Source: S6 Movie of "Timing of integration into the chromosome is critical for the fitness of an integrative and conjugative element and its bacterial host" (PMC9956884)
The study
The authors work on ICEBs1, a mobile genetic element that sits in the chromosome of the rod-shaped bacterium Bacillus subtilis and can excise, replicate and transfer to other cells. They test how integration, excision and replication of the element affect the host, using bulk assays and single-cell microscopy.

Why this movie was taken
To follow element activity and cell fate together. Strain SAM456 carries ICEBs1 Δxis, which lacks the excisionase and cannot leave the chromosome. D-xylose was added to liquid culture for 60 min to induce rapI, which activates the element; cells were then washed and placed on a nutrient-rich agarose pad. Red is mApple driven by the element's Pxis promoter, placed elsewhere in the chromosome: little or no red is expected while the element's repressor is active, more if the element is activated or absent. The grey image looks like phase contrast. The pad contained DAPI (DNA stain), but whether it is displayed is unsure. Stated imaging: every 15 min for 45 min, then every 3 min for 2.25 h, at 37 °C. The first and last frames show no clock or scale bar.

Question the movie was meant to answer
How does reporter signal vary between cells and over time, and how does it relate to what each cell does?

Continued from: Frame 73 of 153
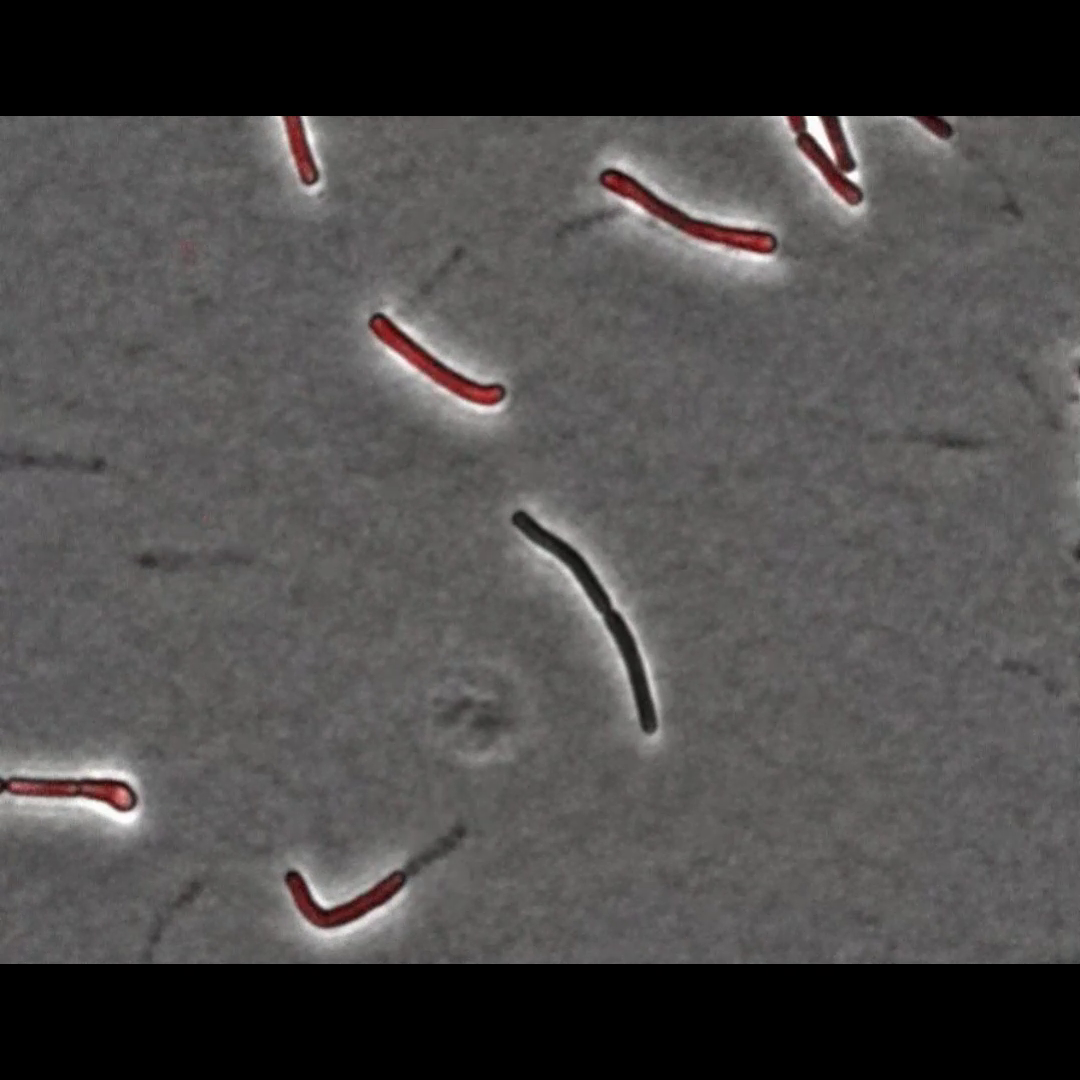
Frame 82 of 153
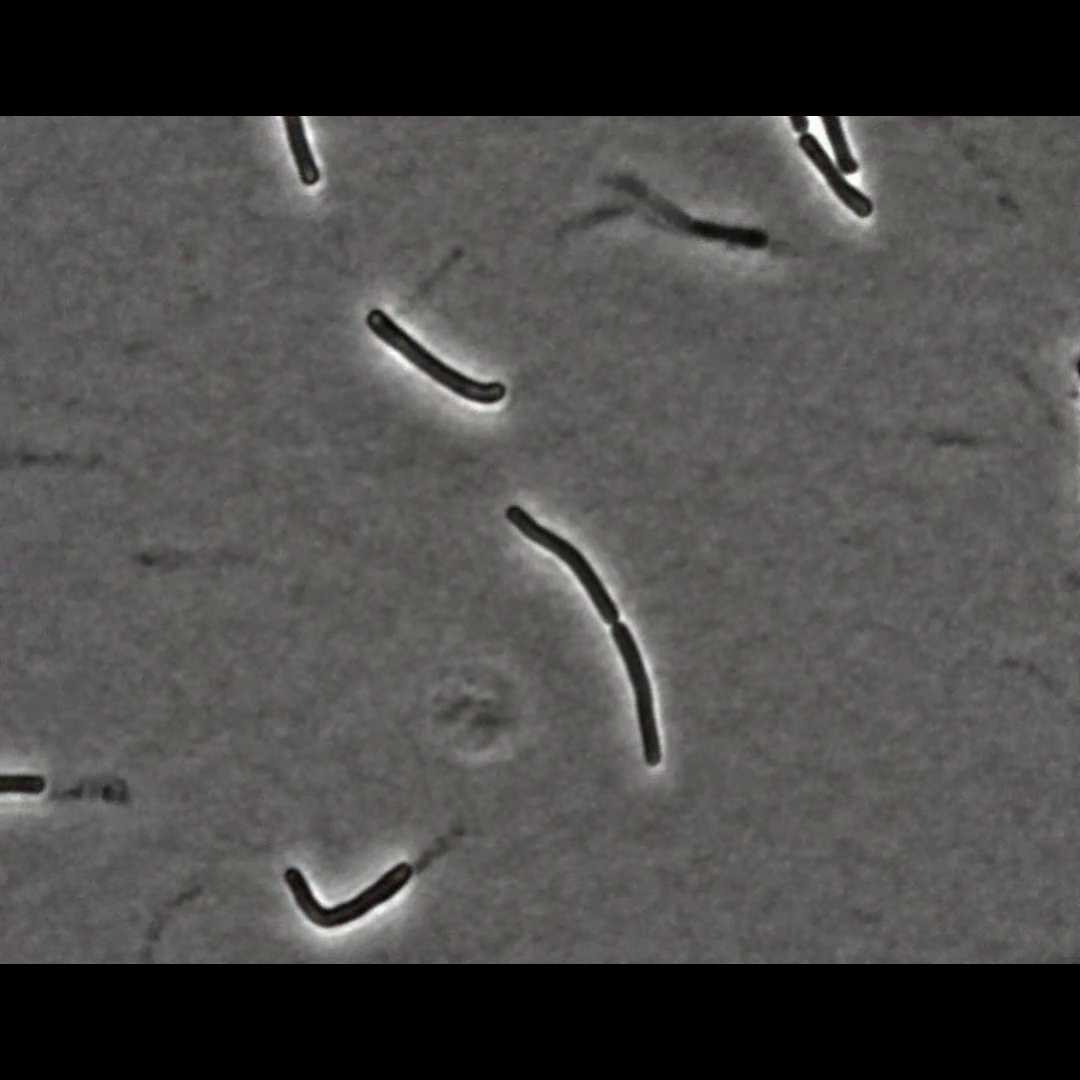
Lysis has now taken the upper cluster's last survivor, formerly its strongest expresser. It gained only a few percent this time, kept mApple and a dark body, then ruptured within one step. One part pales while the other stays dark without its halo, perhaps condensed contents or a second compartment failing more slowly. Strong Pxis activity therefore marked later death, not escape; here growth had slowed before rupture without clearly stopping.

The swollen pole at lower left also became a ghost, probably together with the compartment behind its crosswall, while the cell at the field's edge stays dark and mApple-positive. This supports the wall-weakness reading; dividing did not rescue that cell. The late-brightening cell at the top-right edge lost its mApple while still dark and while its neighbours kept theirs, then vanished, so its envelope probably leaked before it lysed.

The silent central rod lengthens about 15%, with a deep constriction between its daughters. A reporter-positive rod at upper right grows similarly, so derepression does not stop every cell. The former chain tip remains intact but arrested. mApple's absence at the end is again a missing exposure.

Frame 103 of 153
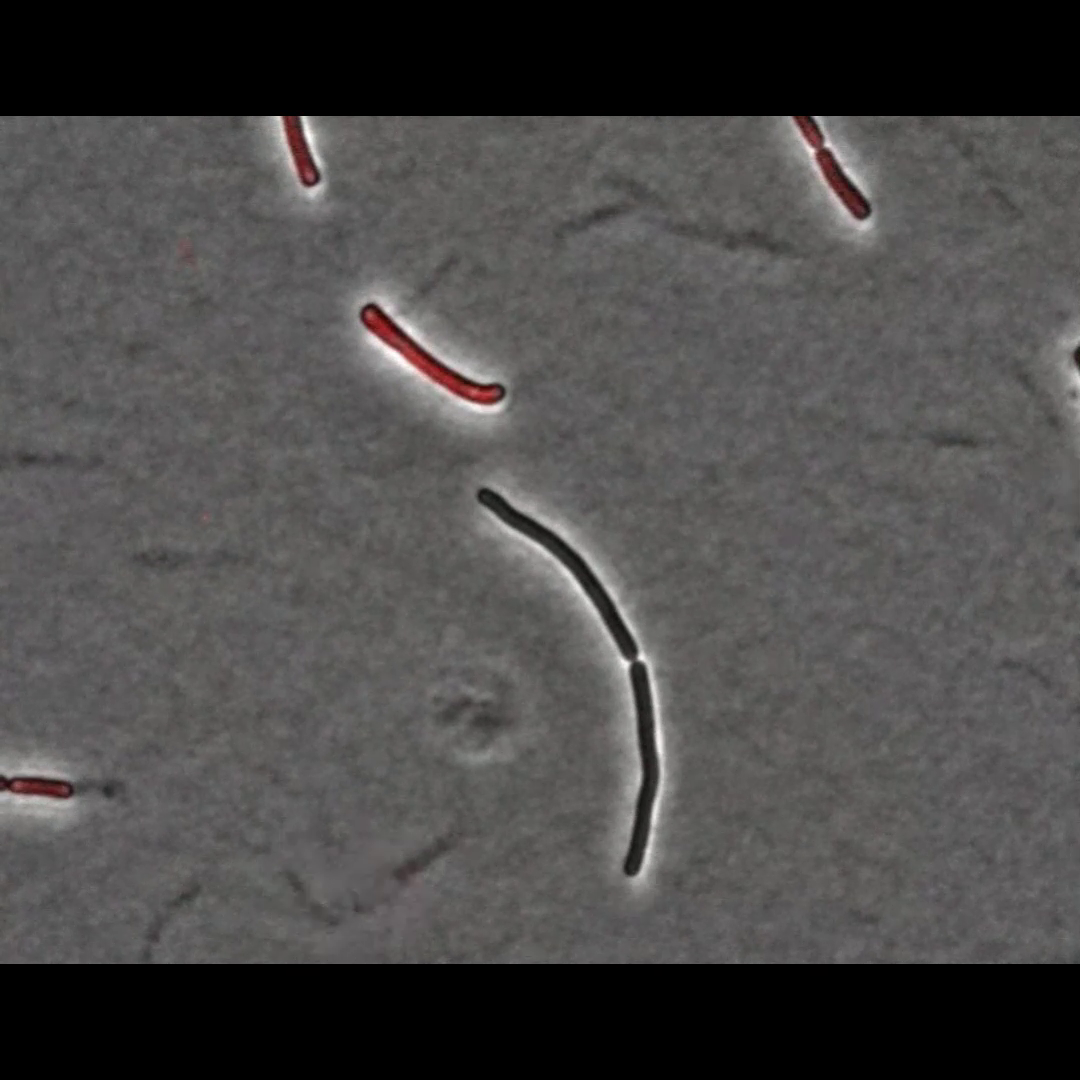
The Pxis-silent cells are now the most productive: both daughters of the central rod lengthen by roughly 50% in 21 min, and the lower one bends at midcell, possibly before another septum. This strengthens the case that continued repression spares cells from in-place replication.

Lysis continues among derepressed cells. The dark remnant in the upper cluster soon pales, completing that failure. One of the side-by-side top-right rods disappears next, without an obvious ghost, so it lysed or left view. The bent lower rod keeps mApple and its dark body until it collapses into a thin ghost with only a trace of mApple, again an abrupt rupture after little growth.

Two moderately reporter-positive lineages still function. The left-edge cell extends inward and shows a constriction, and the remaining top-right rod gains one too, probably by dividing. The former chain tip is brightest yet barely elongates. Earlier I linked strong signal to healthy synthesis; in arrested cells it may instead reflect mApple that growth no longer dilutes.

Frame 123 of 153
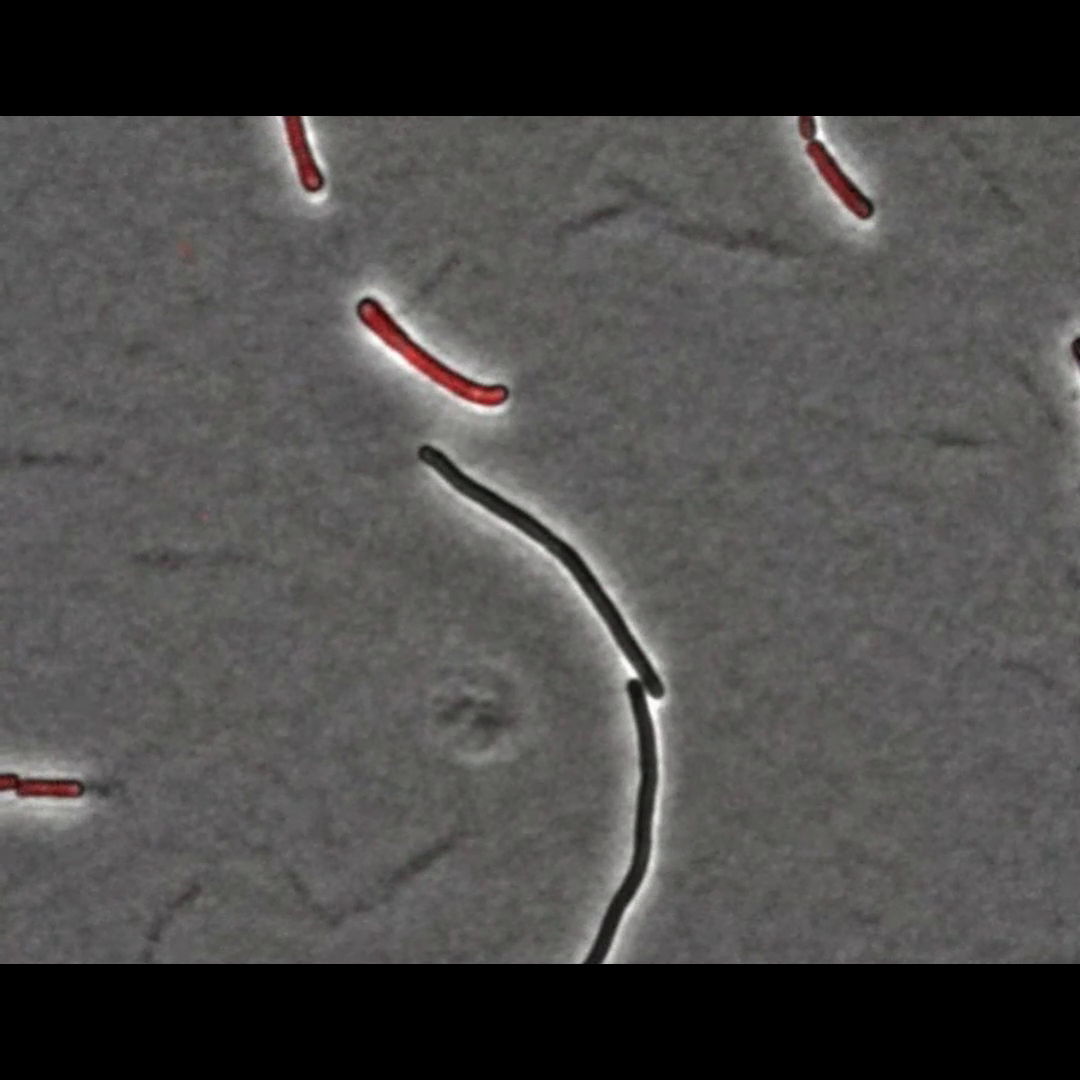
The Pxis-silent lineage is growing and separating while the derepressed survivors lag. The upper daughter lengthens by about 50% and the lower by at least a third before its end leaves view. Late on, their touching ends abruptly slip past each other. Autolysins have probably cut the last shared septal wall, and the two elongating sisters, pushing end to end, then sprang apart. This confirms that the deep constriction was a completed division. The upper daughter shows no new constriction, though an unsplit septum could be hidden in phase contrast.

No visible cell lyses, perhaps because most vulnerable cells have already died. Among derepressed cells, the top-right rod lengthens by 15-20% and the left-edge sisters become offset at their junction, so both lineages appear to be separating too. Both also grow brighter in mApple, by roughly a quarter, despite that growth. Dilution should have dimmed them, so they must be making new reporter: Pxis appears still, or again, open more than two and a half hours after the cells reached the pad. The former chain tip gains only about 5% and stays the brightest, where weak dilution may also help. Silent cells may have received too little RapI to overcome ImmR, but the frames cannot show that.

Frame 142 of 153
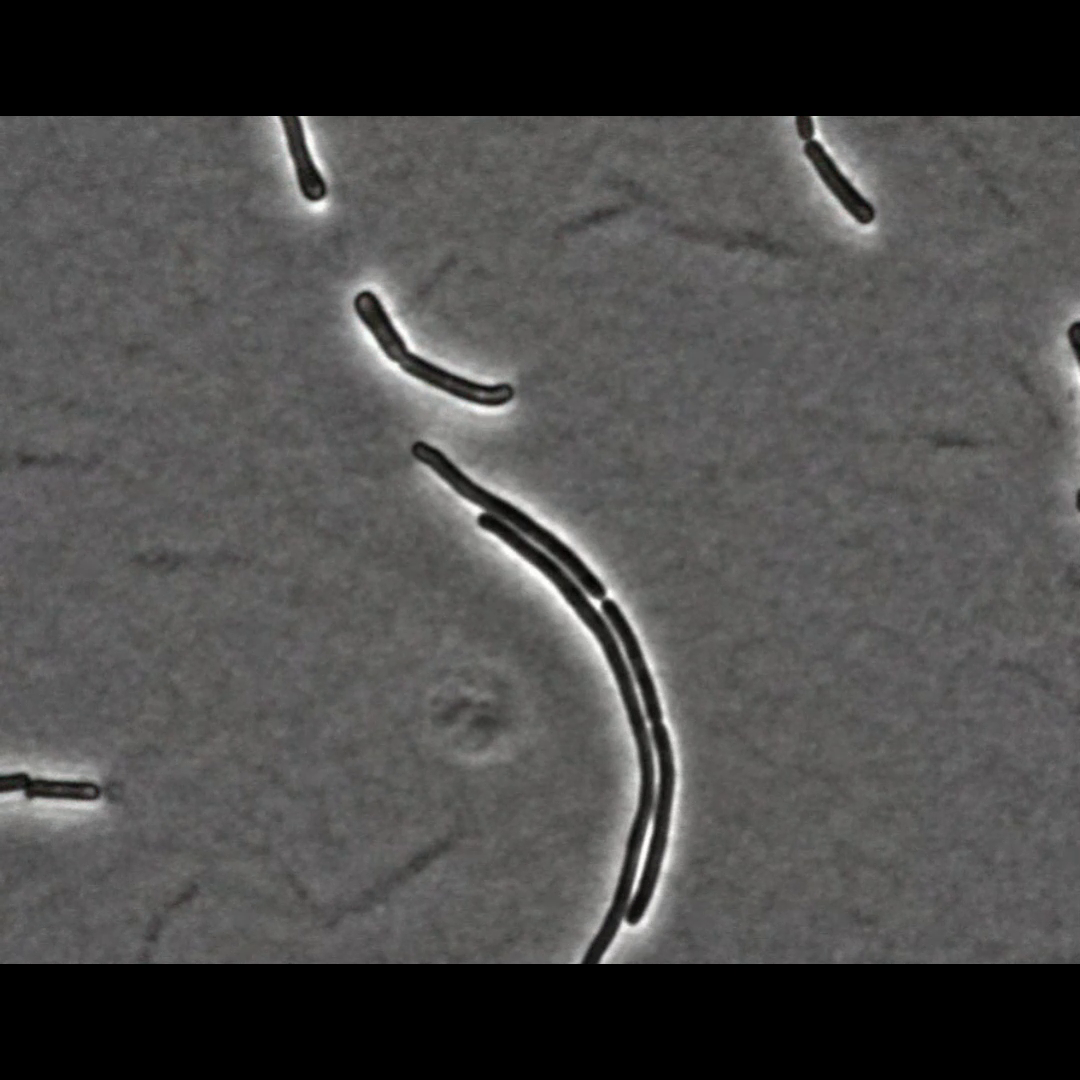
The Pxis-silent lineage is now in rapid growth and division. The upper daughter lengthens by roughly 60%, its midcell bend sharpens into a constriction, and a clear gap then opens between two new cells. The earlier suspicion of a hidden septum was therefore right. The lower of these cells already shows another notch, so septation probably runs ahead of wall splitting. The lower sister, freed at its end, slides alongside as both lineages elongate. None gains mApple when signal is captured, which fits stable repression and cells spared in-place replication, though this remains one lineage.

The derepressed survivors do the opposite: mApple climbs by about half in the top-right rod and the left-edge cells while they extend little, so strong Pxis expression continues. Persistent damage signalling through ImmA, or too little ImmR to re-establish repression, could sustain it; both are guesses.

The strongly derepressed former chain tip gains only about 5% yet develops an off-centre constriction. Calling it arrested was too strong: it can probably still build a septum, perhaps misplaced by a disturbed chromosome, although local wall weakness could also kink it. The top-left cell's pole looks swollen, a shape that preceded lysis elsewhere. The left-edge cell extends modestly, the top-right rod barely changes in length, and no visible cell lyses.

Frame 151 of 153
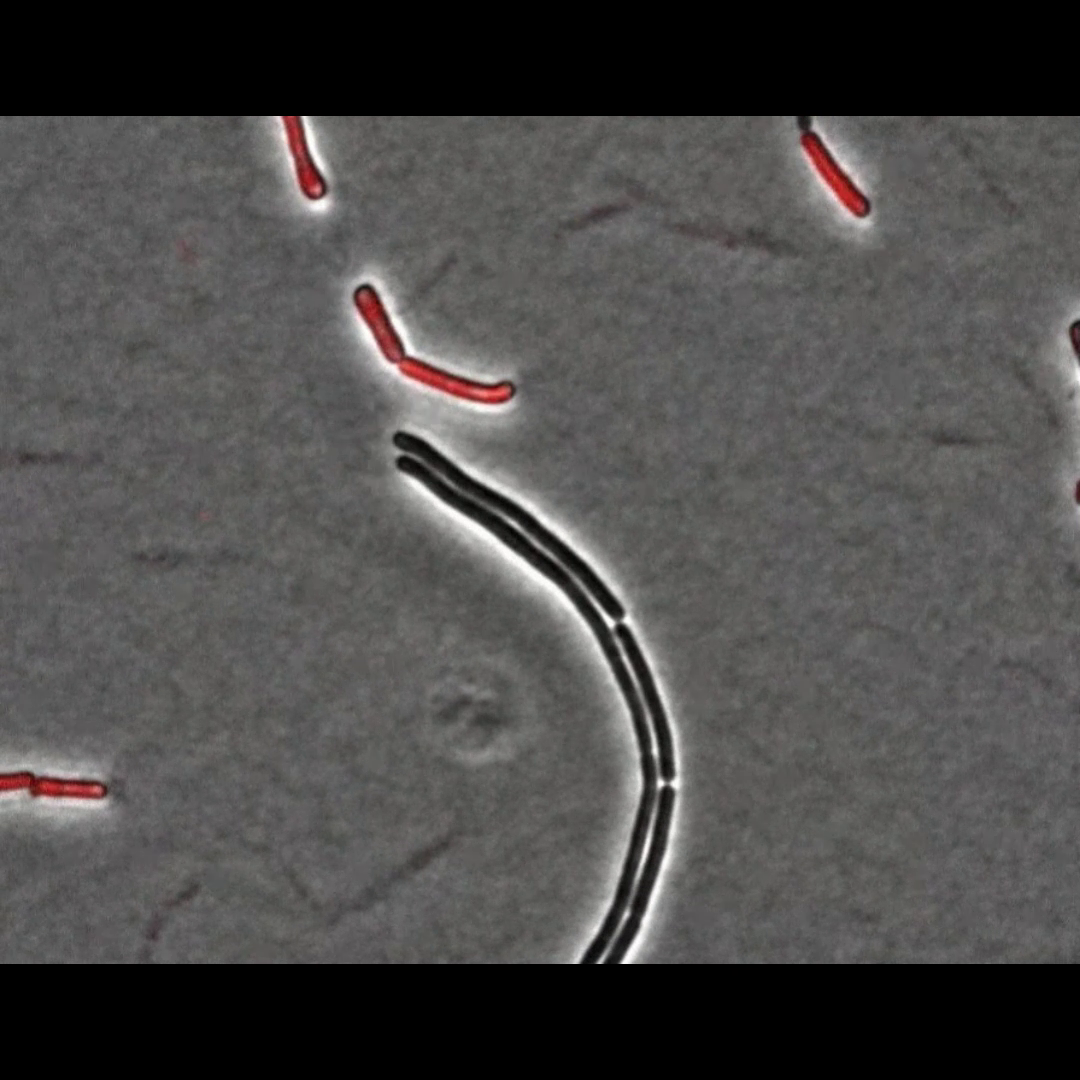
The Pxis-silent lineage keeps growing, and its wall splitting now catches up with septation. Both cells of the upper chain that can be measured lengthen by about 20% in 9 min, and the notch seen earlier below the middle cell opens into a clear gap. The lower sister's free end advances until it nearly draws level with its neighbour's, driven mainly by elongation along the adjoining chain. It shows no clear division site, so it may be one long cell or a chain whose septa have not yet split. None of these cells gains mApple when their neighbours show it, supporting stable repression.

Among derepressed survivors, mApple rises further in the top-right rod and left-edge cells, which now rival the former chain tip, so Pxis remains strongly open in them. The top-right rod's neighbour at the field's edge loses nearly all its mApple while still phase-dark; its envelope may have been breached, as in a nearby cell that lost signal before vanishing.

The former chain tip hardly lengthens, but its off-centre constriction sharpens, and mApple is now dimmer just above the junction than below. That difference favours a sealed septum over the earlier alternative of a weak-wall kink; unequal compartments fit disturbed division-site placement, though the cause remains unseen. The swollen top-left pole still holds mApple, so swelling has not yet led to rupture. The left-edge cell extends roughly 10%, and no visible cell forms a ghost.

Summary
ICEBs1 stays quiet while ImmR represses Pxis. RapI relieves this, but without Xis the element cannot leave the chromosome and probably replicates in place. Times are approximate, from the stated schedule; no clock is shown, and each image is held for three frames.

At 0 min the cells were intact, with faint, uneven mApple. By 30 min (frame 7) most had derepressed Pxis and were still growing. From about 50 min some stalled while others, often strong expressers, kept elongating. The first clear lysis came near 70 min (frame 34), and lysis continued until about 2.3 h (frame 103). Rupture was abrupt, often after growth arrest, and took both dim and bright cells. Finished septa confined it to single compartments. A few reporter-positive cells survived to the end, about 3 h, growing modestly or barely, and brightened over the last 45 min.

The central mApple-silent rod grew slowly at first, divided by frame 82, then roughly quadrupled its visible length by frame 151.

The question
The movie answers this partly. Reporter signal varied among neighbours, including sisters. It rose in most cells over the first 48 min (frames 1–13), appeared late in two initially dim edge cells (frames 43–55), and roughly doubled in two surviving lineages at the end (frames 103–151), so Pxis stayed or became open long after the pulse. Reporter-positive cells commonly arrested and lysed (frames 34–103), whereas the one silent lineage that could be followed throughout grew, divided and stayed dark (frames 52, 82, 151). Another cell, silent at first, gained mApple at a swelling pole and then disappeared (frames 49–73). Lack of activation therefore goes with proliferation.

Among activated cells, mApple level did not predict fate: weak cells burst early, strong ones burst later, and the former chain tip survived among the brightest. Reporter intensity also reflects maturation and dilution. One silent lineage, missing exposures and cells leaving view limit the conclusion. In a companion movie, cells whose element can excise were induced the same way and grew for 3 h without lysis, which points to failed excision and not RapI itself. In-place replication and DNA damage were not seen here.

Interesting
1. The silent rod started slower than many activated cells, then accelerated. Low metabolic activity may have limited RapI induction, so slow growth could precede repression rather than follow it. I am moderately sure of the pattern, unsure of the cause. Test: record growth before xylose alongside RapI and Pxis reporters, with uninduced controls.

2. Some envelopes failed locally or lost tension before lysis: poles and a rod swelled (frames 46, 52), and a chain segment and two short rods shrank by about 10% before bursting (frames 37, 40, 49). Autolytic enzymes or stalled wall synthesis could weaken the wall. Prophages seem less likely, since cells also lysed in the companion movie made to exclude SPβ, PBSX and skin. The shapes are clear, the mechanism is a guess. Test: repeat in autolysin-mutant and replication-defective strains, with a DNA-damage reporter.

3. Reporter rose late in some cells, hours after xylose was removed. In other work the RecA-dependent damage response can also lead ImmA to cleave ImmR (PMC11841131), so damage might keep Pxis open. I am fairly sure of the rise, unsure of the cause. Test: block RecA signalling after induction and follow Pxis together with a damage reporter.

4. The former chain tip barely elongated yet formed an off-centre septum, with mApple dimmer just above it (frame 151). Disturbed nucleoids may misplace division. I am fairly sure of the septum, unsure of the cause. Test: image FtsZ, membrane and nucleoid together, and follow whether either compartment resumes growth.

